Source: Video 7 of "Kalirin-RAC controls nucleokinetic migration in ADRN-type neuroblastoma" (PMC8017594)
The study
The authors use time-lapse imaging, RNAi and inhibitors to study how cultured human neuroblastoma cells of the adrenergic (ADRN) type migrate, how the nucleus is positioned during migration, and what the GTPase RAC1 and kalirin, a protein that can activate RAC1, do in this.

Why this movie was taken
It is part of the loss-of-function tests. The cells are IMR-32_NM, a neuroblastoma line expressing histone H2B fused to a fluorescent protein as nuclear marker (green). The caption lists RAC1 inhibitor (NSC23766), kalirin-GEF1 inhibitor#2 (NPPD) and KALRN siRNA (kalirin knockdown). The conditions seem to be shown one after another: the first frame is labelled RAC1 inhibitor, 0 min, and the last KALRN siRNA, 07:30 (probably h:min), so the field changes and the clock probably restarts. Top: transmitted light; bottom: same field with the green overlay. Scale bar 50 µm. The frame interval is not given for this movie (the methods give 5 min for IMR-32). No untreated control is listed.

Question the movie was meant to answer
How do the cells and their nuclei move, and what shapes do the cells take, under each treatment?

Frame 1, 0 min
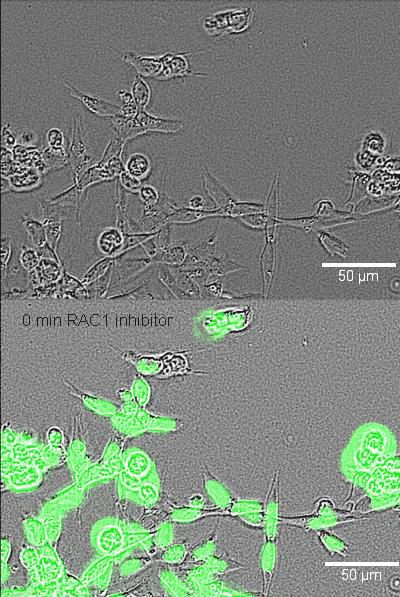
These are IMR-32 neuroblastoma cells, a tumour line of sympathetic neural-crest lineage. Their neuronal character shows in spindle-shaped bodies drawn out into thin, neurite-like processes. Other work suggests how such cells move: actin and adhesions extend and anchor a leading process, then actomyosin and microtubules bring the bulky nucleus forward, so nucleus and cell edge need not advance together. RAC1 drives branched actin assembly at protrusions, and kalirin's GEF1 domain can switch it on by loading it with GTP. NSC23766 blocks RAC1 activation by some of its GEFs, so the movie asks which parts of this cycle survive: protrusion, shape or nuclear movement.

At the start, many cells are attached and polarised, several with a process at each end. They touch end to end in chains linking clusters of rounded cells. H2B marks elongated nuclei that occupy much of the slender bodies and lie along the cell axis; around the clusters the signal spreads beyond the cells, probably blur from piled-up nuclei, so nuclear outlines there are unreliable. Isolated round cells could be dividing, weakly attached or dying. Broad lamellipodia are not obvious, but this cannot be credited to the inhibitor, because time since drug addition is unknown and there is no untreated control.

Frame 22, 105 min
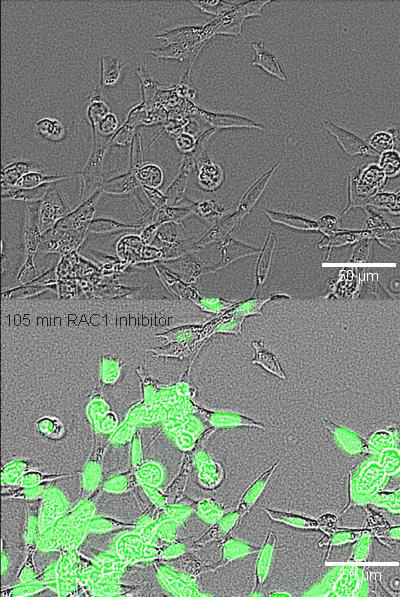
Migration persists in the presence of NSC23766, but in bursts, and one burst is undone by recoil. A spindle cell leaving the central cluster shows both. At 0 min its H2B-marked nucleus lies behind a long leading process. The nucleus drifts little by 20 min, moves roughly 35 µm by 35 min and slows near the cell front by 45, with a long tail stretched back to the cluster, so the leading process acted as a track. Actomyosin contraction or microtubule motors probably drive the jump. Between 50 and 55 min the front lets go: the nucleus is carried about 35 µm back within 5 min and the cell rounds up beside the cluster. The front anchor therefore failed before the tail, and tail tension, elastic and actomyosin, probably pulled the cell in. By 105 it has respread and regained about 25 µm.

Adhesion and contraction also keep reshaping the groups: the chain to the neighbouring cluster thins to a thread and parts between 35 and 40 min, and the compact upper clump flattens into angular, spiky cells. Spreading therefore continues, perhaps using residual RAC1 or CDC42- and formin-driven actin; partial inhibition cannot be excluded. The isolated upper cell has no evident H2B signal, so its nucleus cannot be followed.

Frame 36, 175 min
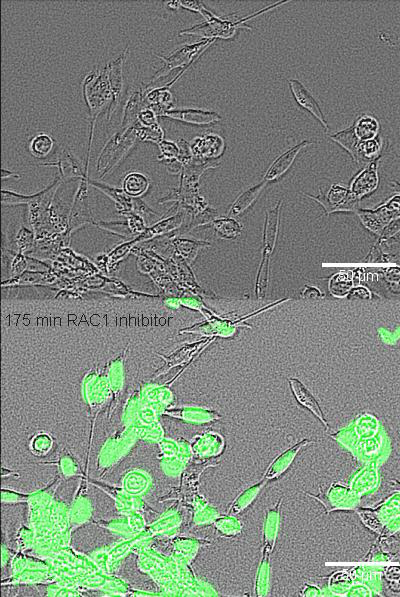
The cells still alternate between pausing and moving under NSC23766, and they can also reverse. The isolated upper cell without H2B signal first draws out into a spindle, stays put until 150 min, then travels about 35 µm in 25 min toward the right-hand cluster. Protrusion probably sets the track, and contraction then carries the body along it.

At the left, a rounded H2B-positive cell spreads, grows a spiky front and advances. Its tail stays anchored to the group below and roughly doubles to about 50 µm between 140 and 175 min, so front advance is outpacing rear release, probably because tail adhesions persist.

A second spindle, projecting from the opposite side of the central cluster to the one that recoiled earlier, now retreats more slowly: after 160 min its tip shortens by about 20 µm and its nucleus slips back toward the cluster by about 15 µm in 10 min, probably as front adhesion fails while the rear pulls. Polarity is therefore reversible, though without a control neither this nor tail retention can be attributed to RAC1 inhibition.

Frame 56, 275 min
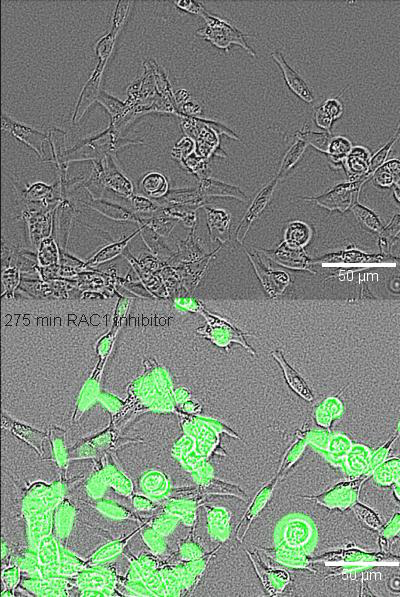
Under NSC23766, contact redirects these cells, but not always the same way. The H2B-negative spindle reaches the right-hand cluster at 190 min, stays in contact until about 200, lets go by 205 and pulls back roughly 25 µm, resembling contact inhibition of locomotion. After 255 its tip turns back, and a round H2B-positive pair that leaves the cluster by 275 comes within about 10 µm of it, so the avoidance looks temporary. Another spindle from below, joined at 205 min by a second H2B-marked nucleus, instead compacts by 225 and is attached to that cluster by 250, so adhesion can also win.

The two spindle cells in tandem show saltatory nuclear movement. Their nuclei separate to nearly 50 µm by 225 min; then the rear nucleus jumps about 25 µm in 15 min while its tail stays behind, and the gap widens again. Tension stored during stretching probably drives the jump through actomyosin, with the tail as anchor. Net travel is small, but the front cell now touches the cluster.

The isolated round H2B-positive cell at the left spreads into a spindle by 210 min, so rounding there was reversible, not death. The large round central cell stays round for the whole interval without visibly dividing.

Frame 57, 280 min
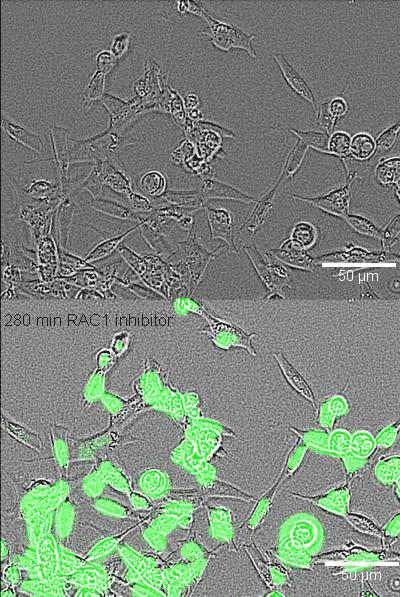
The chain at the upper left was under tension, and it recoils within 5 min. At 275 min its three nuclei were strung along a stretched line leading out of view. The outermost cell has now dropped at least 25 µm toward its neighbours and rounded up. The second nucleus shifts about 10 µm the same way, while the lowest cell shortens and its nucleus moves slightly toward the others. The far anchor probably failed just outside the field, and elastic and actomyosin tension then pulled the cells together. Their cell-cell contacts held, so adhesion to the substrate or to an unseen partner was the weaker link.

The H2B-negative spindle extends its tip by several micrometres and touches the paired cells beside the right-hand cluster, so its earlier withdrawal was not lasting avoidance. In the tandem pair, the rear nucleus slips back about 8 µm toward its tail, so nuclear advance there is reversible. Contraction thus persists under NSC23766, though its dependence on RAC1 remains untested here.

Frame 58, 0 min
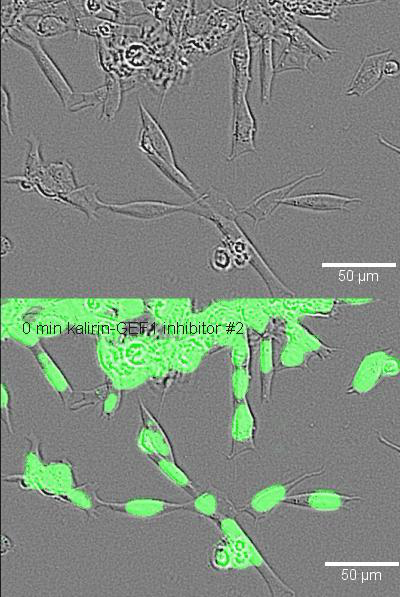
A different culture now begins, treated with the kalirin-GEF1 inhibitor NPPD, so none of the apparent change is cell movement and no cell carries over from the RAC1-inhibitor field. NPPD is meant to act one step upstream, stopping kalirin's GEF1 domain from loading RAC1 with GTP; other GEFs could still activate RAC1, and longer kalirin isoforms also have a RhoA-directed GEF2 domain.

At the start these cells are already polarised. Spindle cells project from a dense cluster, one group in single file, its end cell carrying a spiky front with the H2B-marked nucleus about 10–15 µm behind the tip. Farther out, cells join end to end in a branching chain, probably using neighbours as tracks or anchors. One spans roughly 70 µm with its nucleus near the middle, a useful reference for later nuclear advance. Time since drug addition is unknown, and cell density differs, so differences from the previous field cannot be assigned to kalirin.

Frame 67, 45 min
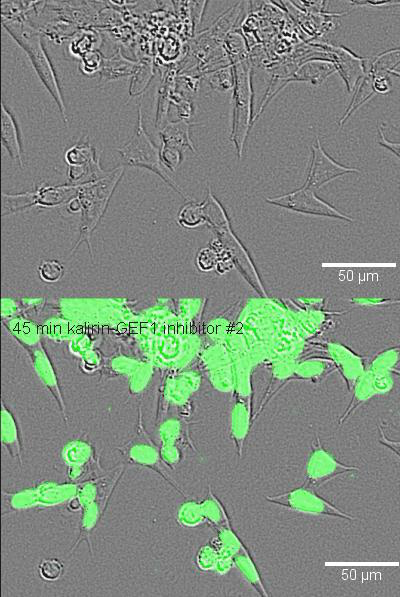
Tension in the branching chain is breaking it apart under NPPD, so contraction persists. The upper right-hand cell lets go between 15 and 25 min, compacts and respreads into a pronged shape, carrying its nucleus about 35 µm. In the 70 µm reference cell, the nucleus drifts some 15 µm toward the left-hand group by 25 min. That end then releases, and the nucleus snaps back about 40 µm within 5 min as the cell shortens and rounds against the junction cell. Such speed suggests elastic recoil plus actomyosin pull rather than active nuclear advance.

Slower migration runs alongside. The lower nucleus of the tandem pair moves steadily, about 25 µm in 45 min, away from the junction while its tail stays attached. Another cell leaves the dense cluster and probably rounds up on reaching the left-hand group. Respreading needs new actin assembly, so other GEFs, residual kalirin activity or RAC1-independent routes may supply it; no control separates these.

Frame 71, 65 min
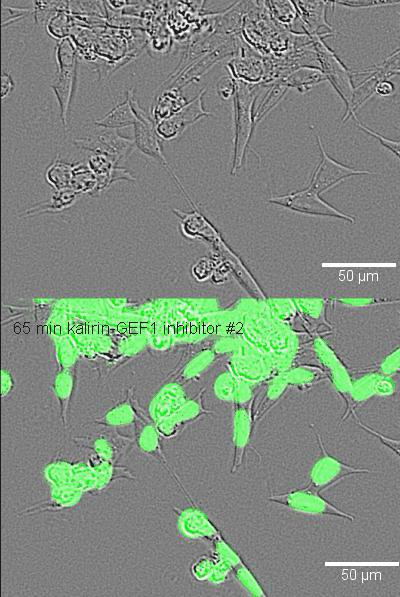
Tension again remodels the cell network under NPPD, and adhesion decides which cells yield. The left-hand group's lower cell holds its long leg until 55 min, loses it by 60, and its H2B-marked nucleus swings up about 30 µm. By 65 min the group has contracted into a compact clump, leaving a thin tail behind while spiky protrusions grow on the opposite side. The upper-left spindle also loses its rear anchor between 55 and 60 min but keeps its tip. The round H2B-negative cell vanishes in the same step, so a brief physical disturbance could have helped these releases.

Active migration continues: one cell leaves the dense cluster, moves its nucleus about 20 µm in 10 min, rounds at 55 min, then stops and respreads against the star-shaped cell. That cell narrows, and its nucleus turns to align with the thread still tethering it to the junction cell, suggesting that pull deforms the nucleus's surroundings. Protrusion and contraction both survive; kalirin's contribution remains unresolved without a control.

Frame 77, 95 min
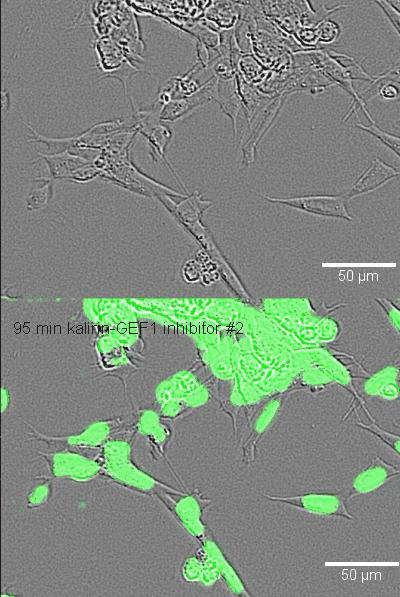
Under NPPD the cells rebuild the network that tension had just pulled apart, so protrusion and nuclear movement both continue. The left-hand clump loosens into angular cells. One of them grows a pointed process from 75 min, which meets the junction cell's front by about 85 min. The new link then thickens, and the H2B signal stretches along it by 95 min, so the nucleus probably follows the process, although two nuclei may overlap there. The junction cell itself elongates from round and respreads a spiky front. At the clump's far side, a small H2B-positive cell separates and moves off.

Adhesion failure elsewhere is sudden: the upper-left spindle is lost into the dense cluster between 85 and 90 min, and the cluster's central spindle is largely pulled back in by 95.

The outer cell of the right-hand pair drops its upward process by 70 min. Its nucleus creeps until 85, then moves about 20 µm in 10 min, the saltatory pattern seen under NSC23766. The shared pattern cannot separate drug tolerance from incomplete inhibition.

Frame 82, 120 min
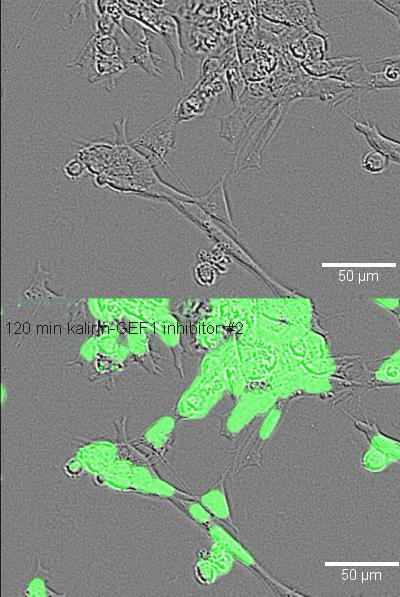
Under NPPD the network again stores tension and releases it, with slower spreading between releases. In the right-hand pair the inner cell now yields: its pointed tip, facing away from its partner, lets go between 100 and 105 min, and its H2B-marked nucleus is carried about 35 µm in 5 min toward the outer cell, where it rounds up by 110. The partner that had crept outward earlier therefore held its adhesions. The left-hand clump draws together while stretching a long process outward. That anchor fails between 115 and 120 min, and the clump compacts, keeping its link to the junction. The small cell that had moved off is back against the clump and rounded by 110, so its departure was not lasting.

At the junction, one H2B signal becomes two-lobed, then separates into two nuclei. Without mitotic rounding, overlapping cells coming apart is likelier than division. One spreads into a triangle with long prongs. Just below, the strand cell's nucleus shifts roughly 15 µm toward the junction between 110 and 115, while the tandem cell's nucleus hardly moves.

A nucleus also emerges from the dense cluster behind a flat, fan-shaped front, so fairly broad protrusion remains possible, perhaps through other RAC1 GEFs.

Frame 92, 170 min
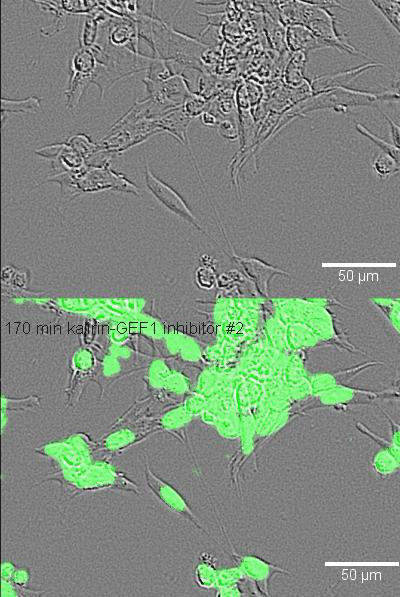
Under NPPD the cells exchange one set of connections for another, linking more to the dense cluster and less to the lower strand. The triangular cell loses its upward prong between 130 and 135 min and rounds onto the strand. After 145 it moves down it, its H2B-marked nucleus travelling about 30 µm, and respreads with prongs by 170, so rounding again precedes relocation.

The strand's link to the clump breaks between 155 and 160. Unlike earlier releases, the spindle's nucleus barely shifts, so tension there was probably low or the cell held its own adhesions.

Meanwhile two spindles move down to the cluster's neck, one nucleus covering roughly 30 µm between 130 and 155. A flattened bridge joins clump to cluster, and a nucleus leaves the clump along it by 170, following earlier protrusion. The fan-shaped front noted at 120 gives way to narrow, branched processes; without a control, this narrowing cannot be credited to kalirin inhibition.

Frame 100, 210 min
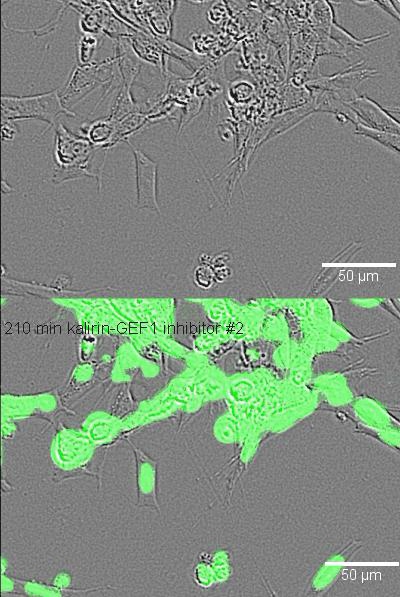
Under NPPD the network keeps releasing, rounding and reconnecting, now pulling the left-hand clump and dense cluster together. The strand spindle loses its lower hold between 170 and 175 min, and its H2B-marked nucleus is carried about 20 µm upward as it rounds. The lower end therefore held tension even though the upper break caused little recoil. The cell then respreads, briefly touches the clump, and by 195 is four-cornered on a new axis while its nucleus stays nearly in place, so shape and nuclear position can uncouple.

Near the lower cells, what is probably the triangular cell rounds, respreads as a spindle and moves its nucleus nearly 50 µm in 40 min.

The bridge thins as a nucleus-containing lobe extends from the clump. Between 205 and 210 the cluster-edge cell loses its downward prong, the clump's outer end shifts about 15 µm inward, and nuclei now line the bridge. Anchor loss plus actomyosin contraction along intact cell-cell contacts would explain this. A broadly spreading cell also reaches the clump from the left, so spreading persists.

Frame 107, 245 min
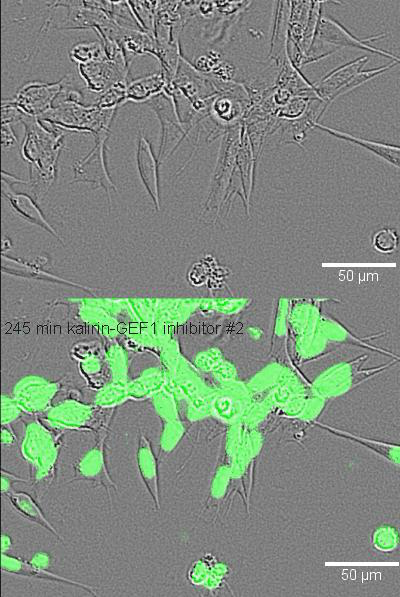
Under NPPD the bridge gives way cell by cell, and the clump disperses rather than being drawn in. The bridge thins into a file of spindles from 215 min and parts between 220 and 235, with little recoil, so its cells had probably gained substrate anchors of their own. The clump loosens into angular cells. One has spread into a pronged triangle by 235, and another appears to touch the bridge remnant again by 245.

At the cluster's neck the nucleus catches up with the front. The branched tips extend only slightly, while the leading H2B-marked nucleus holds until 225 and then moves about 20 µm by 235, before nearly pausing. Protrusions probably held the track for an actomyosin- or motor-driven advance.

The former strand spindle loses its contact with the bridge after 225 and narrows, its nucleus slipping back about 12 µm. The lower right-hand spindle rounds between 220 and 235, ending roughly 45 µm away; anchor loss is likelier than mitosis, as no division is visible. Another spindle leaves the cluster's right side, trailing a long tail.

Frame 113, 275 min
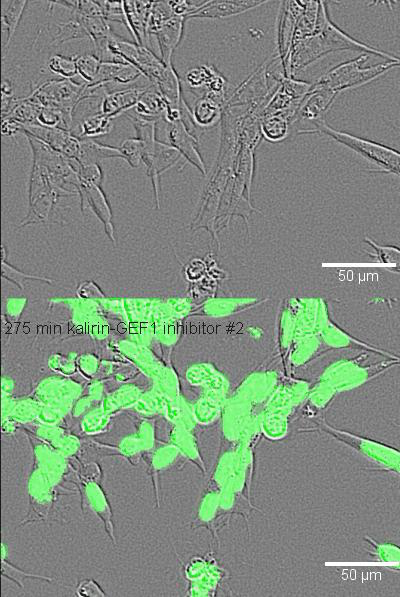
Under NPPD the cells leave the clump and cluster by turning their polarity and nuclei outward. The pronged triangle narrows into a spindle; from 255 min its round H2B-marked nucleus elongates, rotates from crosswise to nearly lengthwise, and moves about 20 µm outward. Narrowing cortex and cytoskeletal pull probably turn it. The clump's lowest cell advances behind a flat, spiky front, and at the neck nucleus and tips now advance together, about 15–20 µm.

Contact redirects the former strand spindle: another nucleus emerges below the bridge at 260 and meets it by 265, then the spindle's nucleus moves up about 15 µm while its tail stays anchored.

A weakly H2B-positive cell at the left compacts after 260 and travels roughly 20 µm per 5 min, so it is probably loosely attached. The rounded lower-right cell respreads without visible division, supporting reversible rounding. Beside the cluster, a blebbed cell's H2B signal becomes several small bodies, probably apoptosis; without a control, NPPD toxicity cannot be inferred.

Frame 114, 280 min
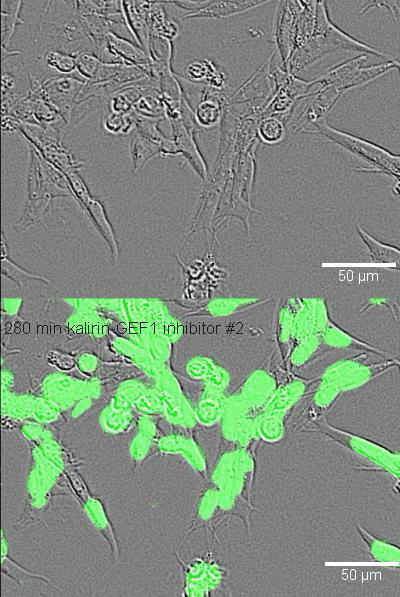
Under NPPD the last links between clump and cluster give way within 5 min, and stored tension pulls the cells apart. The bridge-remnant cell that was reaching toward the clump loses its process, rounds up and recoils about 15 µm toward the cluster. Just below it, the neighbouring pair loses both its sideward process and the long lower tail, so the tail anchor noted at 275 min has failed. One H2B-marked nucleus now lies closer to the cluster arm, and the other cell turns lengthwise on short prongs. The neck cells and right-hand spindle barely shift, which favours local anchor failure over a jolt to the whole dish.

At the clump, the narrowed spindle keeps advancing, its nucleus by about 12 µm and its tip slightly more. Behind it a round H2B-negative cell stretches out in file, probably pulled by or following its neighbour. The blebbed cell above the clump loses its H2B signal, consistent with nuclear breakdown, though display thresholding could contribute.

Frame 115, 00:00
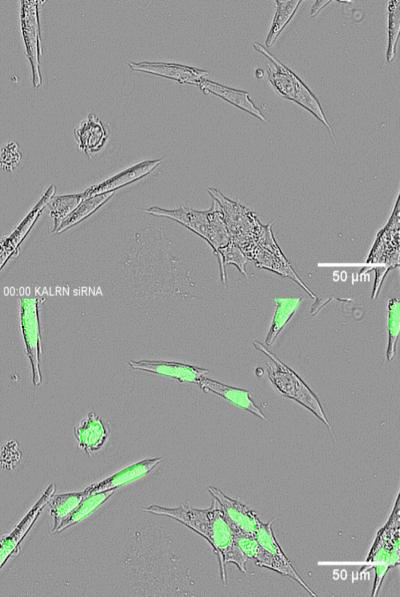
A third culture begins here, with kalirin knocked down by KALRN siRNA, so no cell carries over from the NPPD field. NPPD targets one catalytic domain, whereas siRNA lowers the protein itself, so in targeted isoforms any RhoA-directed GEF2 and scaffolding functions should fall too. Knockdown efficiency is not shown.

These cells still polarise: most are slender spindles with H2B-marked nuclei lying lengthwise, and one cluster of at least four nuclei spreads flat with tapered prongs. Kalirin depletion to this level therefore does not abolish process formation or spreading. In an end-to-end pair, both nuclei sit toward the same end of their cells; in the lower-left group, one nucleus lies only about 5–10 µm behind a pointed tip. These offsets suggest polarity, but travel direction is not yet known.

Two rounded, ragged cells, one H2B-positive, could be dying or reversibly rounded. The sparser culture leaves fewer neighbours to pull on or follow, so differences from earlier fields cannot be assigned to kalirin loss.

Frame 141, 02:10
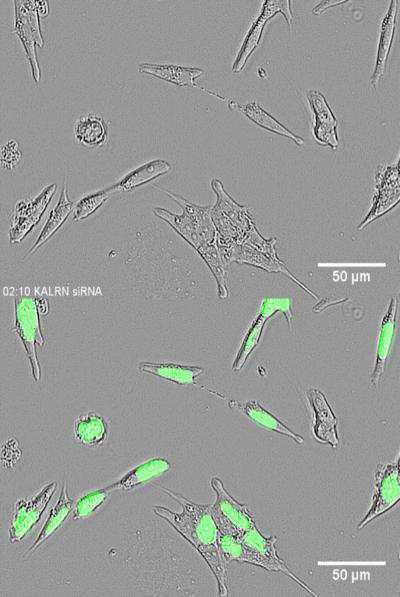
Kalirin-depleted cells still couple protrusion to nuclear movement and still contract. In the end-to-end pair the lower cell is the one that travels: its H2B-marked nucleus moves about 40 µm outward by small steps until 01:40 while the upper nucleus stays nearly in place, drawing their link into a thread. The nucleus then turns and slips back about 15 µm by 02:10 while the thread, now beaded, still holds, so pull from the tether may help to reverse it. The lower cell's forward-set nucleus thus predicted its first direction, but the upper cell's did not.

Abrupt release also persists. The H2B-negative spindle meets a cell that rounded and respread above it and stretches to roughly 100 µm by 01:50, then shortens by more than half between 01:55 and 02:05. Its lower tip holds, so the upper anchor failed and elastic and actomyosin tension probably pulled the body down.

At the lower left, side-by-side cells slide into single file and one separates, while the leading nucleus closes on a blunter tip. The flat cluster reshapes its prongs around almost stationary nuclei, so protrusion alone need not move them. Residual kalirin or other RAC1 activators could sustain this; no control tells.

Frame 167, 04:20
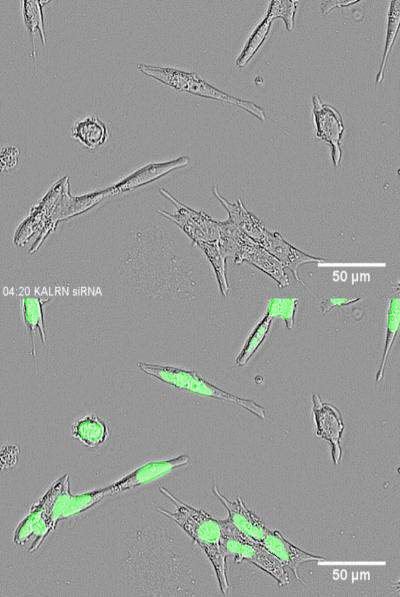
Kalirin-depleted cells can reverse polarity and carry the nucleus with them. The end-to-end pair's lower cell continues its return: its H2B-marked nucleus moves about 15 µm more toward its neighbour by 02:30 while the thread remains, so tether pull may contribute. The thread is gone by 02:55, yet the cell grows a spiky front on that side and its nucleus travels roughly 20 µm more after 03:15, as the old outward process thins and is lost. Untethered movement points to new protrusion plus actomyosin pull. By 04:20 the nuclear signals overlap, though fusion cannot be inferred.

At the lower left, the leading cell extends its tip about 10–15 µm while its nucleus shows little net movement; the cell behind slides back into the group. The flat cluster replaces a lost prong, and its outermost nucleus then shifts about 15 µm that way, so protrusion and nuclear movement sometimes couple here too. The ragged H2B-positive cell stays round, making death more plausible.

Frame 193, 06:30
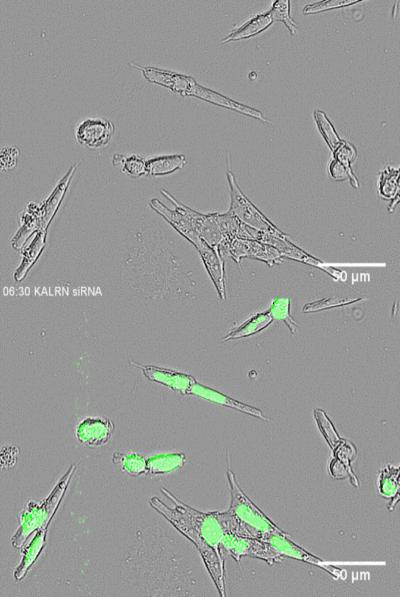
Kalirin-depleted cells still follow one another, branch and contract. At the lower left, an H2B-marked nucleus leaves the group by 04:40, moving about 20 µm up the leading cell's tail. It then nearly pauses while its cell becomes triangular and grows a side prong, with a long tether still holding it to the group. Between 05:45 and 06:10 that tether fails and the nucleus is carried about 25 µm as the cell rounds against its neighbour. The leading cell shortens too, but its tip holds, so front adhesion and cell-cell contact outlasted the rear anchor, and actomyosin and elastic tension probably drove the collapse.

The end-to-end pair resolves again into two nuclei by 04:40, so the earlier merged signal was overlap, not fusion.

Beside the H2B-negative spindle, a round body present since 04:40 becomes two smaller ones after 06:10. This may be division, but without H2B signal overlapping cells cannot be excluded.

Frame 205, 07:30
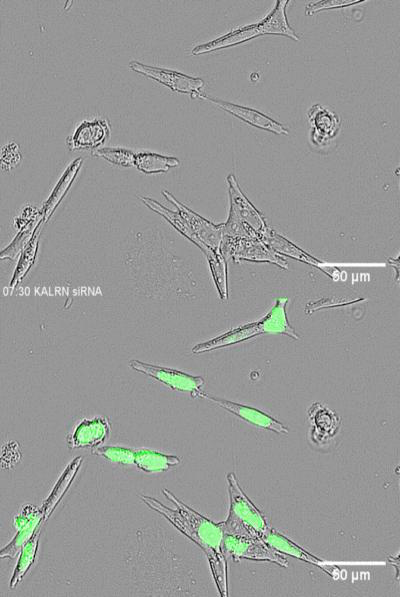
In kalirin-depleted cells, nuclear advance can be nearly continuous and can outpace the front. The end-to-end pair's lower cell turns outward again: its tip briefly forks, then gains about 15 µm, while the H2B-marked nucleus moves nearly 40 µm in small steps, fastest in the last 10 min. The upper nucleus barely shifts and their link thins to a thread, so the nucleus is probably drawn forward by actomyosin or motors against that tether. In the uppermost pair, the tip extends about 25 µm; its nucleus follows until 07:10, then slips partly back.

The H2B-negative spindle loses its lower anchor between 06:45 and 06:50, the reverse of its earlier release: the upper tip holds while the lower end recoils more than 20 µm, and the cell compacts with its round neighbours into one ragged mass, so division remains unproven. The lower-left group's former leaders respread and touch the round H2B-positive cell by 07:20. That cell turns slightly oval but keeps its blebbed edge, so its fate stays open.

Protrusion, contraction and nuclear movement thus persist under all three treatments, but without a control or measured knockdown their rates cannot be judged.

